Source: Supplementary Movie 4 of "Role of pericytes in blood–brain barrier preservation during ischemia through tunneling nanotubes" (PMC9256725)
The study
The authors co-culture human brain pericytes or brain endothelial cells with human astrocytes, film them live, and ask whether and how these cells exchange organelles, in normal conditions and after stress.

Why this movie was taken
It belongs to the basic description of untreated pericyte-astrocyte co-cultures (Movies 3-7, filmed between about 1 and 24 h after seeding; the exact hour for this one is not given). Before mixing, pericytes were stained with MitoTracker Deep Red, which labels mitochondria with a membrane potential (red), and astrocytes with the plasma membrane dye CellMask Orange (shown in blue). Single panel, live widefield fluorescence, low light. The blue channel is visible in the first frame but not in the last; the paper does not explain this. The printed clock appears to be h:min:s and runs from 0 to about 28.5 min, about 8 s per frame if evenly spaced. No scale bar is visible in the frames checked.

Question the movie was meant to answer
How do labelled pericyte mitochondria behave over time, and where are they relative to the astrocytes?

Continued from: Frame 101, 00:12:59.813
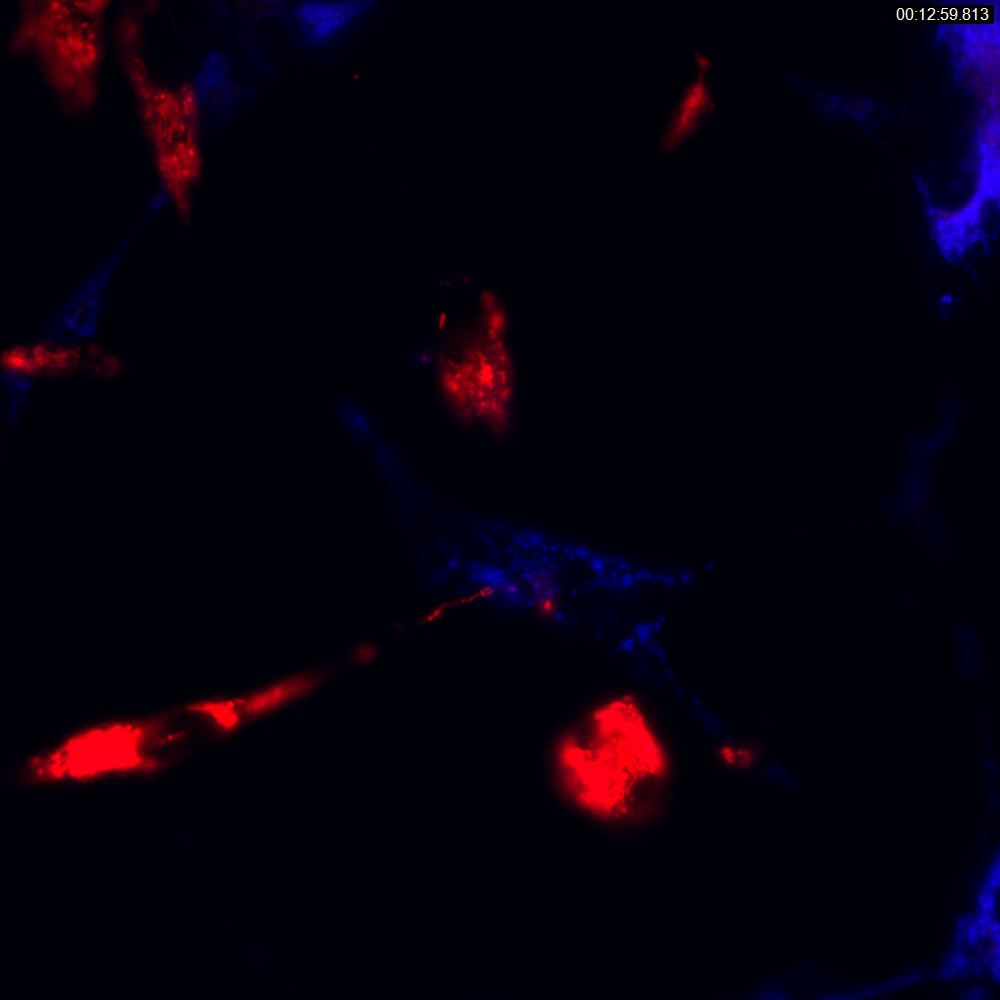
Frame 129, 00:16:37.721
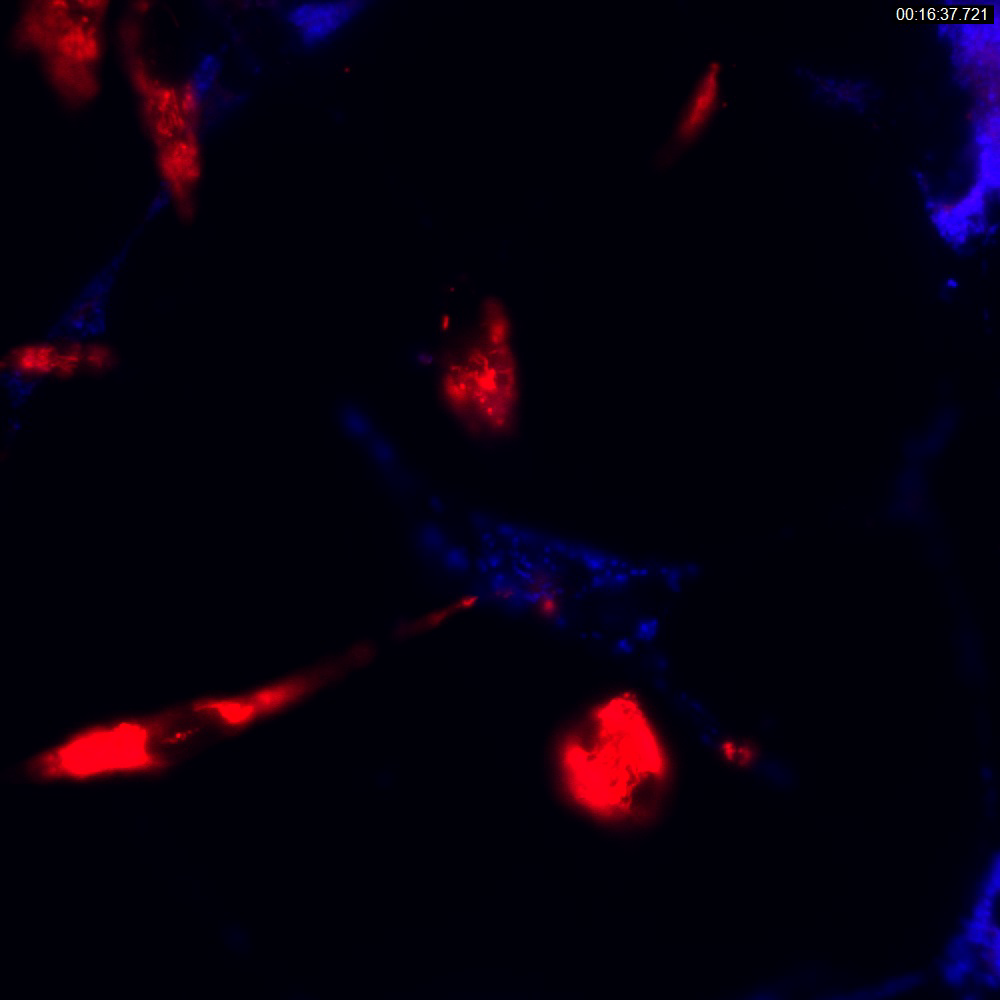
The elongated pericyte draws its tip mitochondria back from the astrocyte while its cell body keeps creeping forward. After about a minute of little change, the front of the MitoTracker thread recedes gradually and its rear lengthens toward the cell body, narrowing the weak stretch behind it. The loop opens or collapses into a bright end just short of most of the CellMask signal. Dynein-driven backward transport or retraction of the process itself could do this. Defocus blurs the shaft but is less likely to shift its still-distinct end.

My "anchored tip" was too strong, because MitoTracker marks mitochondria and the pericyte membrane is unlabelled; an unseen extension may still touch the astrocyte.

The faint double-labelled spot and the brighter body over the astrocyte stay behind, so neither is visibly tied to the withdrawing thread, although transfer before filming remains possible. Larger CellMask clusters appear on the astrocyte's pericyte-facing side, probably gathered endosomes, partly blurred.

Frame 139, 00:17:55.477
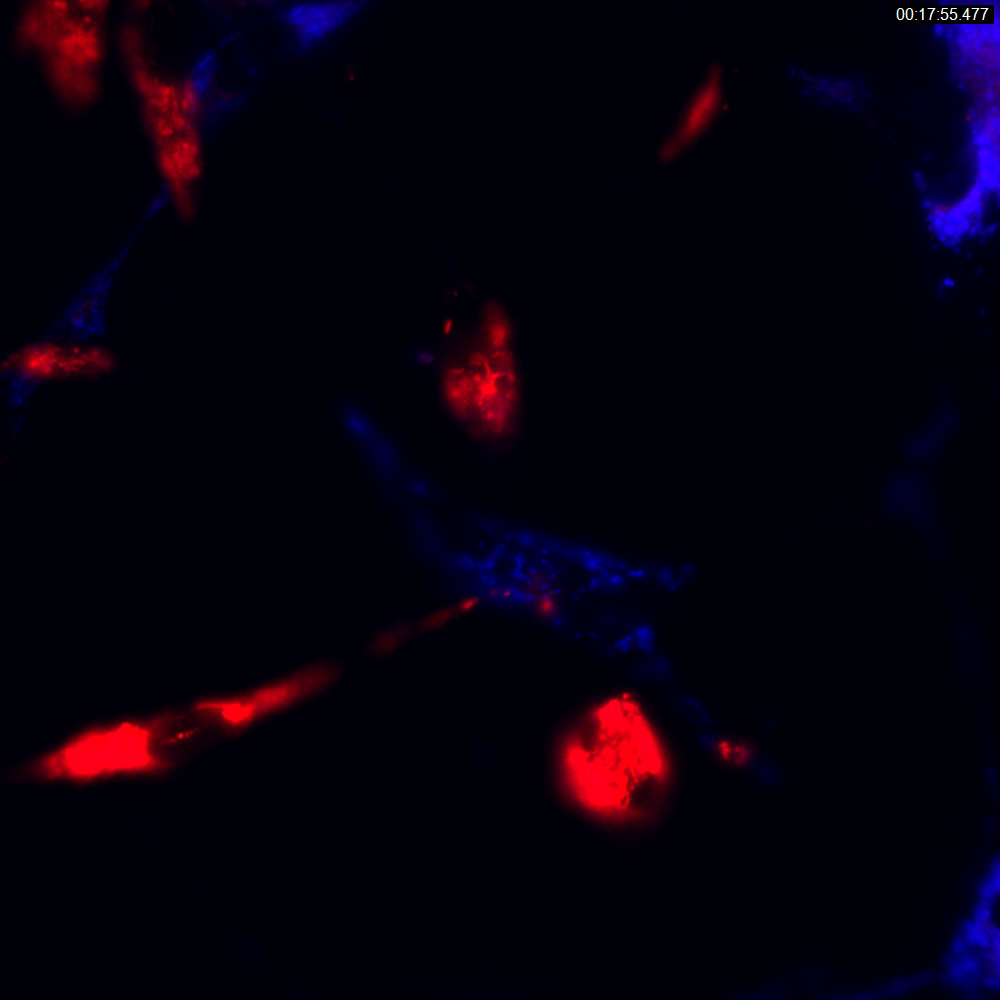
The elongated pericyte breaks up the mitochondrial stretch in its process again and moves the front portion toward the astrocyte. Over the first half minute or so, the faint leading end of the stretch pulls away from the brighter mitochondria near the cell body. This segment then creeps toward the tip thread, while the remaining front lies further back and a dark gap widens between them. Opposing kinesin and dynein forces could separate neighbouring mitochondria this way, or fission could have occurred; the blur hides which. Renewed forward movement means the recent withdrawal was not a lasting reversal of the whole pool.

The tip mitochondria barely recede further, and the cell body makes no clear advance, so both movements have slowed or paused.

Beyond the tip, the faint double-labelled spot now resolves into two small MitoTracker puncta roughly in line with the thread. They could occupy an unlabelled pericyte extension or sit in or on the astrocyte. None is seen leaving the tip, and sharper focus could explain their appearance, so transfer remains unshown.

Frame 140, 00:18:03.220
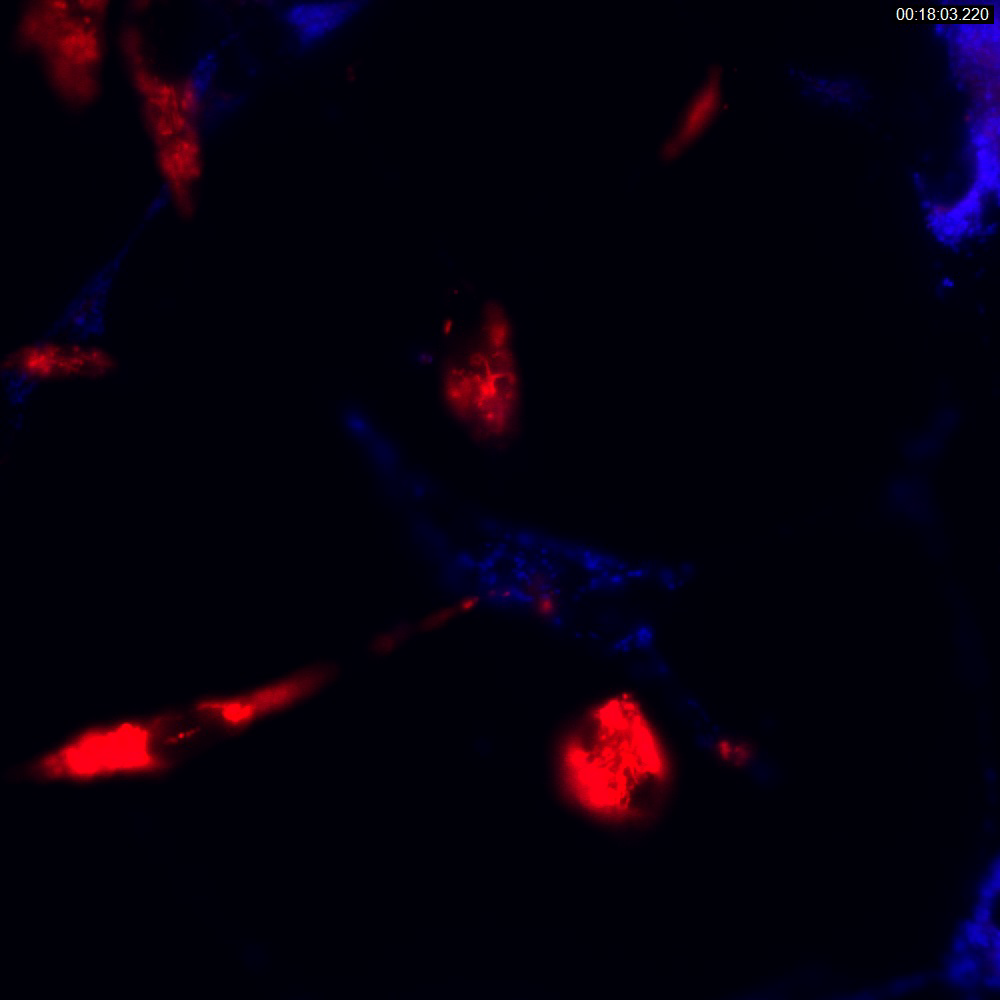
The elongated pericyte holds its mitochondria nearly still over these 8 s, and none visibly passes to the astrocyte. The detached mid-process segment stays separated from the mitochondria nearer the cell body by the same dark gap, and the tip thread keeps its place. At the speeds known for motor-driven runs, a mitochondrion could have moved several of its own widths in this time, so these are probably docked or paused, and the earlier shifts were slow creep or intermittent steps.

Beyond the tip, both small MitoTracker puncta persist in the same positions and spacing, so they are unlikely to be noise or freely drifting debris. Something probably holds them, whether an unlabelled pericyte extension or the astrocyte, and their alignment with the thread cannot decide between these. The brighter body over the astrocyte is also unmoved, while the surrounding CellMask puncta change only slightly, too little to call directed endosome traffic.

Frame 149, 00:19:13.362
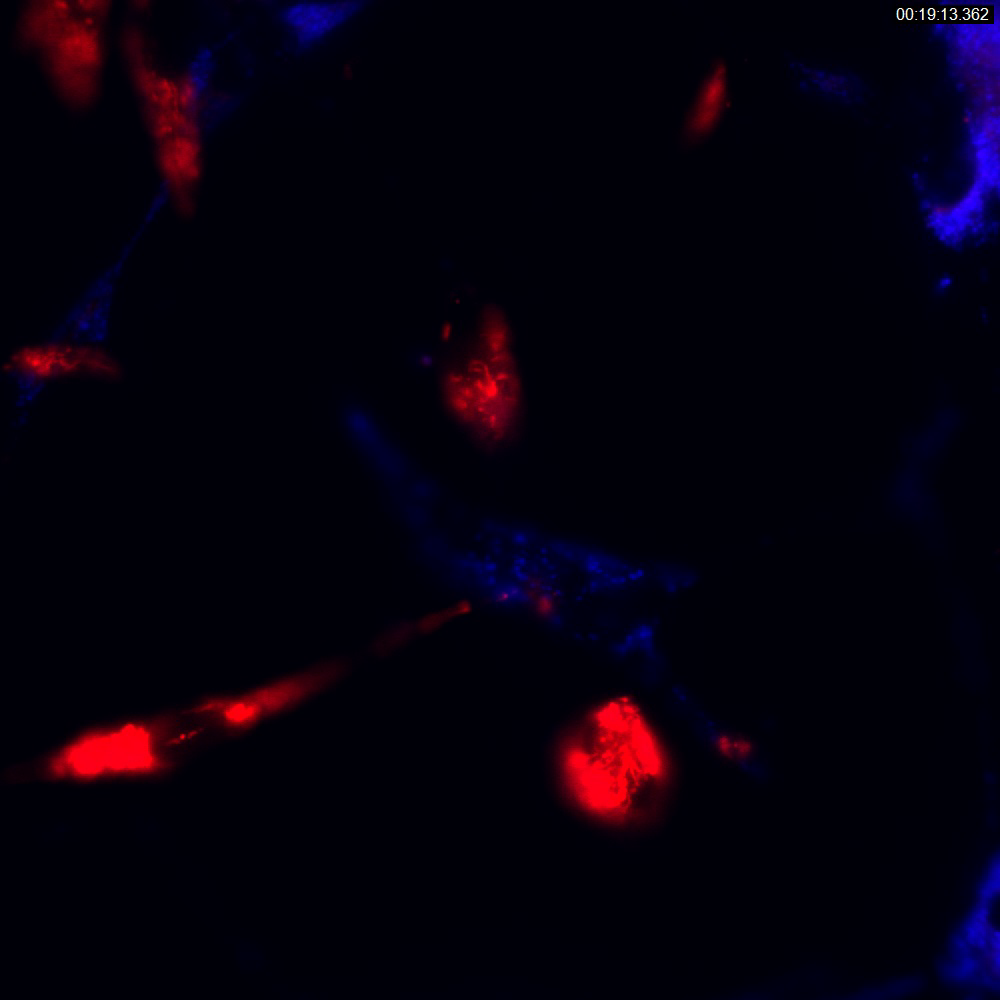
The elongated pericyte resumes moving its cell body toward the astrocyte while its tip mitochondria draw slightly back, so the mitochondrial array shortens from both ends. The packed mitochondria behind the presumed nucleus and the cluster ahead of it creep forward together as the trailing end thins and retracts, which fits slow actomyosin-driven rear retraction.

In the process, the front near the cell body extends again and the dark gap narrows, while the detached segment loses its distinct outline and fades into a weak trail behind the tip. This makes fission a weaker explanation for the earlier gap, although defocus also smooths this stretch. The thread's end condenses into a small bead just outside most of the CellMask signal, possibly a mitochondrion rounding up.

Beyond it, the punctum nearer the pericyte dims into a weak streak while the other stays clear. At about 18:50 a faint MitoTracker trace briefly spans the space between the bead and the two puncta, which favours their lying in one pericyte extension. None visibly crosses.

Elsewhere, a small spindle-shaped pericyte shifts its mitochondria toward one end and shortens at the other, partly exaggerated by blur.

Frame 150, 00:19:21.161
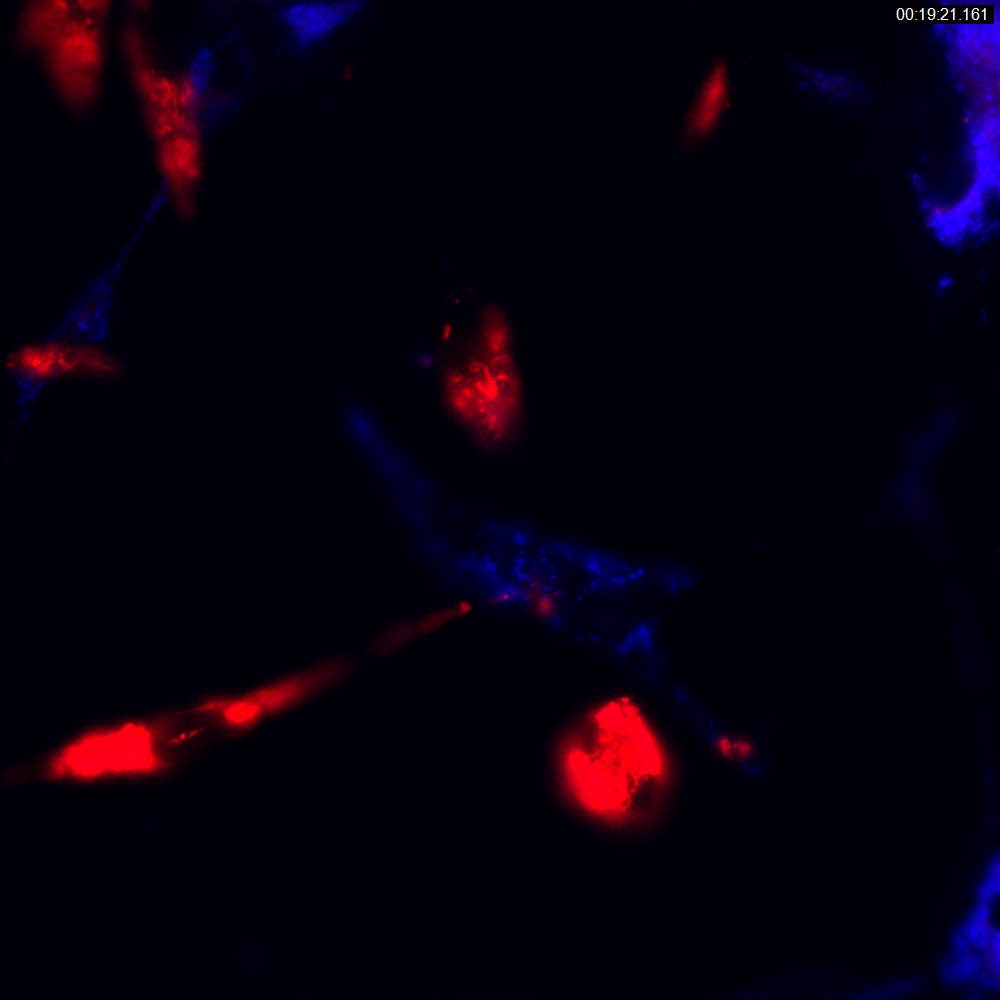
The elongated pericyte holds its mitochondria almost in place over these 8 s, and none visibly passes to the astrocyte. The bead at the end of the thread, the weak stretch behind it and the cell body barely move, so the shortening I described earlier is too slow to register here.

Beyond the bead, the weak streak on the pericyte-facing side becomes clearer, leading to the punctum that had stayed clear. Every cell brightens at once in this step, and the astrocytes' CellMask with them, by up to about a quarter, so the nearer punctum had dimmed close to the limit of visibility and had not left. The streak could be one elongated mitochondrion or two close together. It points along the process, but a gap still separates it from the bead, and the brighter body over the astrocyte stays put.

The compact pericyte keeps the same mitochondrial strands within an unchanged outline. Some of them merge into bright patches only because the signal saturates, so neither remodelling nor a change of depth is shown.

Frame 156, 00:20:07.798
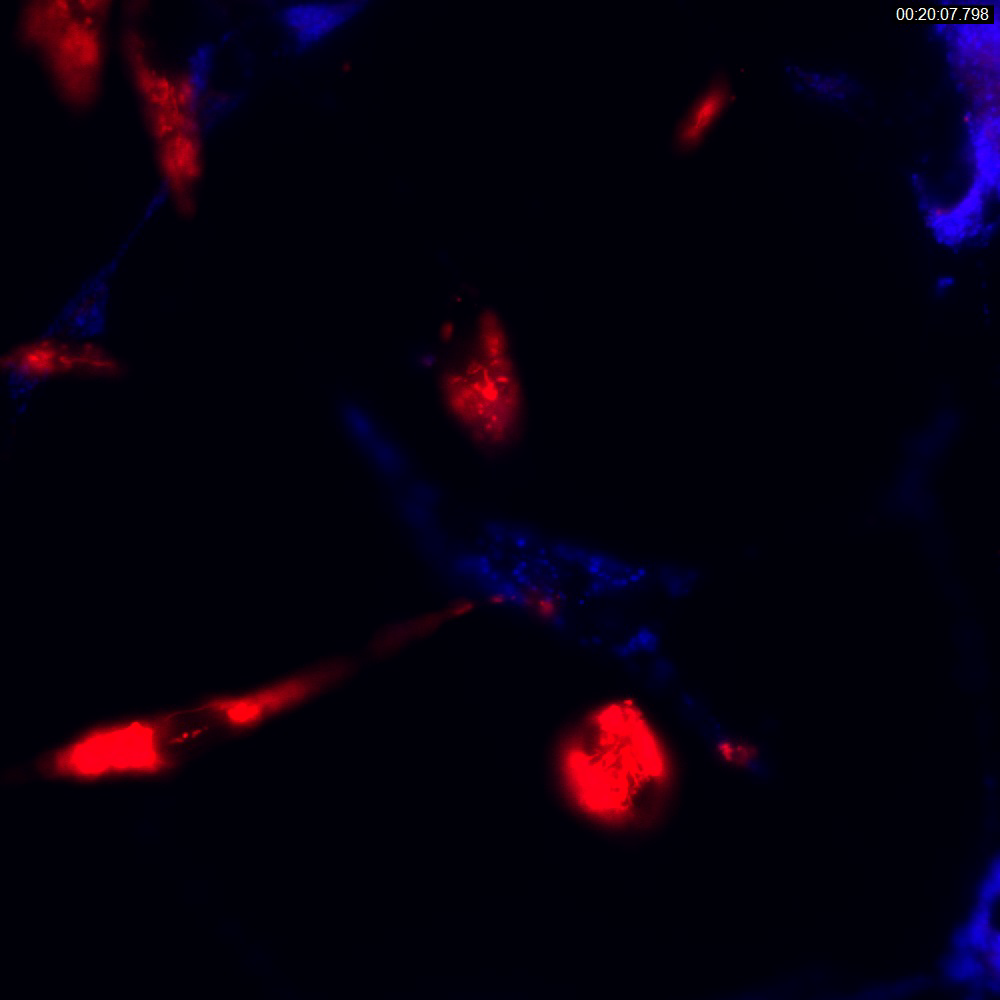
The elongated pericyte creeps forward again, while its mitochondria near the contact stretch slightly toward the astrocyte instead of withdrawing. Its trailing end thins and the packed mitochondria edge forward, consistent with slow rear retraction. A fine MitoTracker strand arches along one edge of the presumed nucleus, in addition to the short beaded one that crosses it, so the mitochondrial pools behind and ahead of it are probably linked by a narrow cytoplasmic path.

At the tip, the bead loses its round shape and tapers back into a thread, so the rounding I suggested earlier did not last. The streak beyond it concentrates into a brighter spot that moves toward the pericyte, and a barely visible trace appears in the narrowing gap between them. An unlabelled extension could hold both, drawing its outlying mitochondrion back. No mitochondrion visibly crosses into the astrocyte, and the body over it stays put.

The small spindle-shaped pericyte swings its mitochondria back along its axis, reversing its previous shift. This is more likely redistribution within the cell than migration.

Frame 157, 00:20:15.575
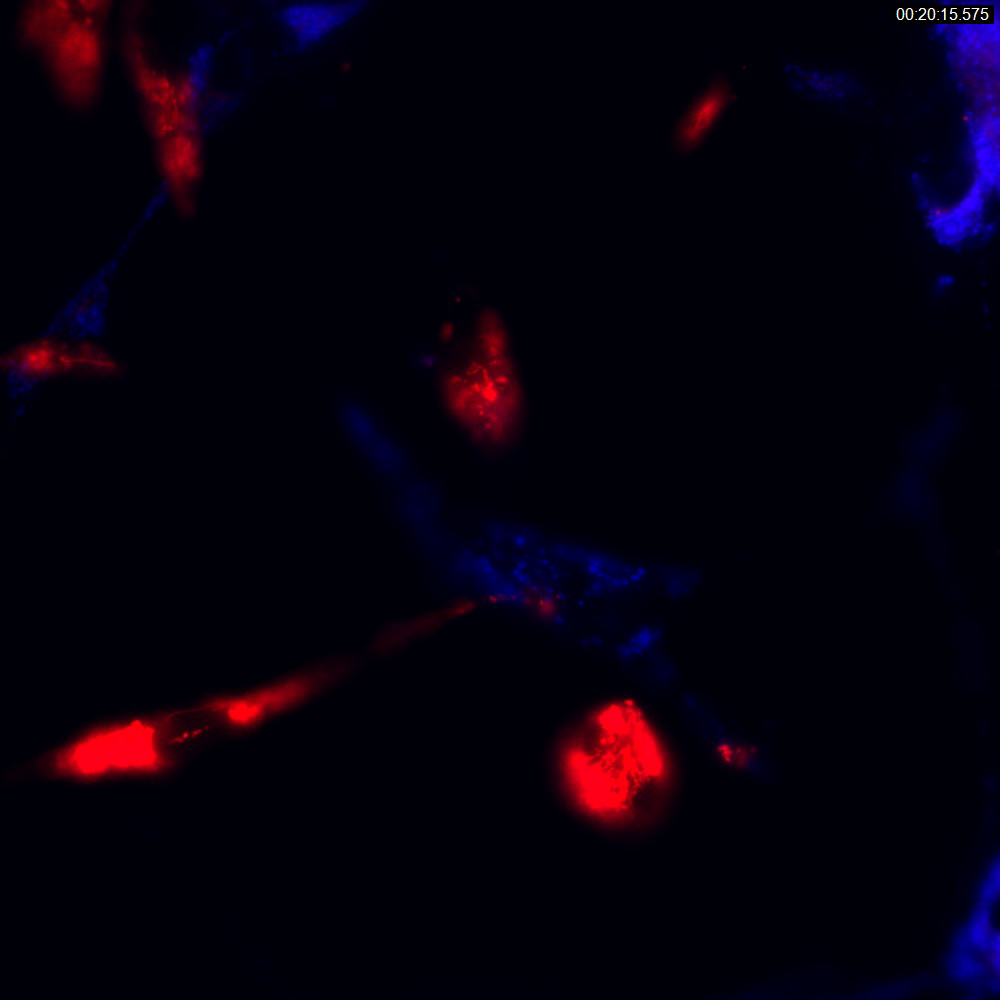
The elongated pericyte makes no clear movement of its cell body in these 8 s, and no mitochondrion visibly passes to the astrocyte. The cluster ahead of the presumed nucleus and the thread's end hold their places, as expected if the forward creep takes minutes.

Beyond the thread, the single bright spot resolves into a short row of two or three tiny MitoTracker puncta, and the nearest continues its shift toward the thread, though a gap remains. The whole field dims by about a tenth in this step, which helps separate neighbours that were probably already there, so fission is not shown. The continuing shift is steady from frame to frame, so it is real movement, probably of a mitochondrion being drawn back along an unlabelled pericyte extension.

The stationary body over the astrocyte also shows a small sharp dot within its haze, so it is probably a cluster rather than one mitochondrion. A similar group of discrete puncta sits at the far end of the astrocyte's process, with no pericyte process visibly reaching it; transferred mitochondria, pericyte fragments and dye taken up into endosomes all remain possible.

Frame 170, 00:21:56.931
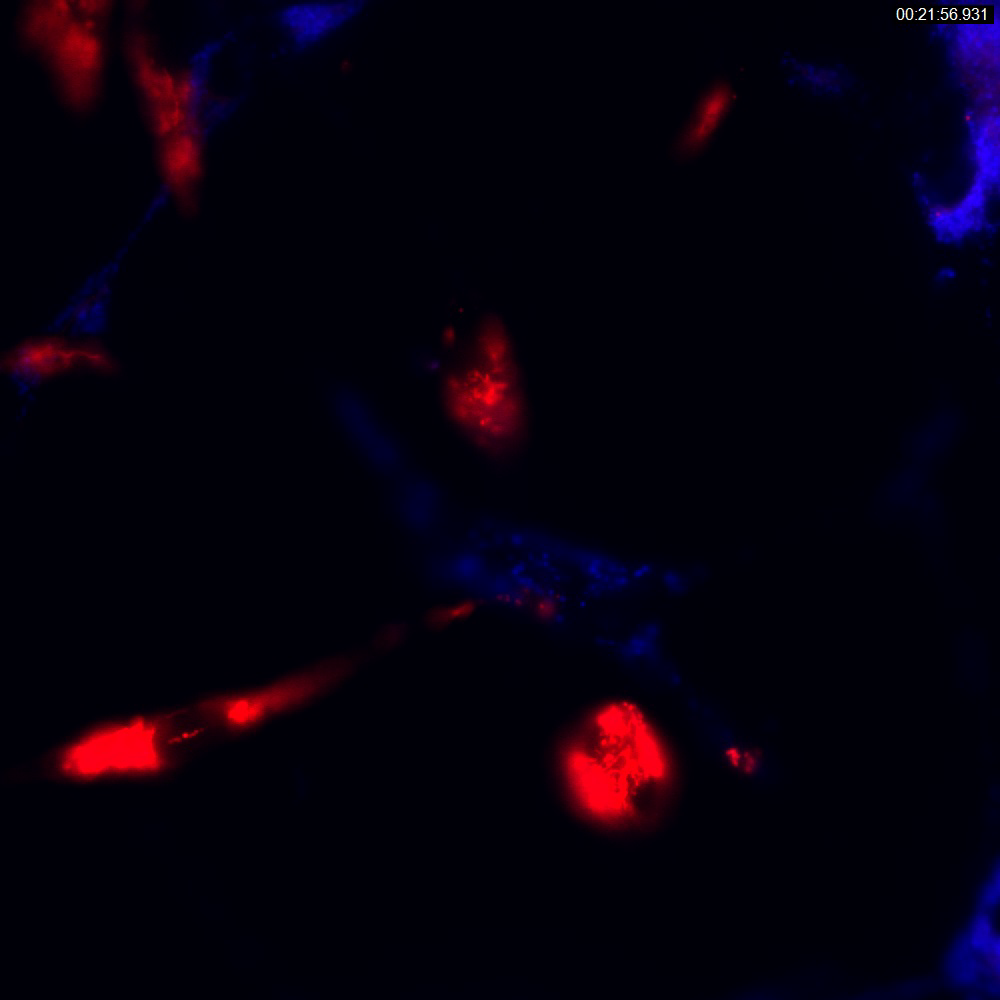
The elongated pericyte takes back a mitochondrion from the astrocyte's margin. The nearest of the puncta beyond its tip keeps moving toward the thread, becomes continuous with it by about 20:31 and is part of its tapered end by 21:10. A pericyte mitochondrion drawn back along a thin, unlabelled extension, probably by dynein or by the extension retracting, explains this best, and it is opposite to delivery. The gap to the remaining puncta is wider only because this one has left. Of those, one leaves the flank of the bright body and also shifts toward the pericyte, while the body stays put. None is seen entering the astrocyte.

Over the last minute the thread draws into a short, bright segment with a dim MitoTracker patch behind it and gaps on either side, probably mitochondria condensing or sliding apart; fission is not resolved. The cell's trailing end thins further, consistent with rear retraction.

The MitoTracker cluster at the far end of the astrocyte's process creeps outward and becomes more compact. The faint CellMask there seems to shift with it, so the astrocyte is probably carrying it as the process extends, whether inside or on its surface. This does not reveal its origin.

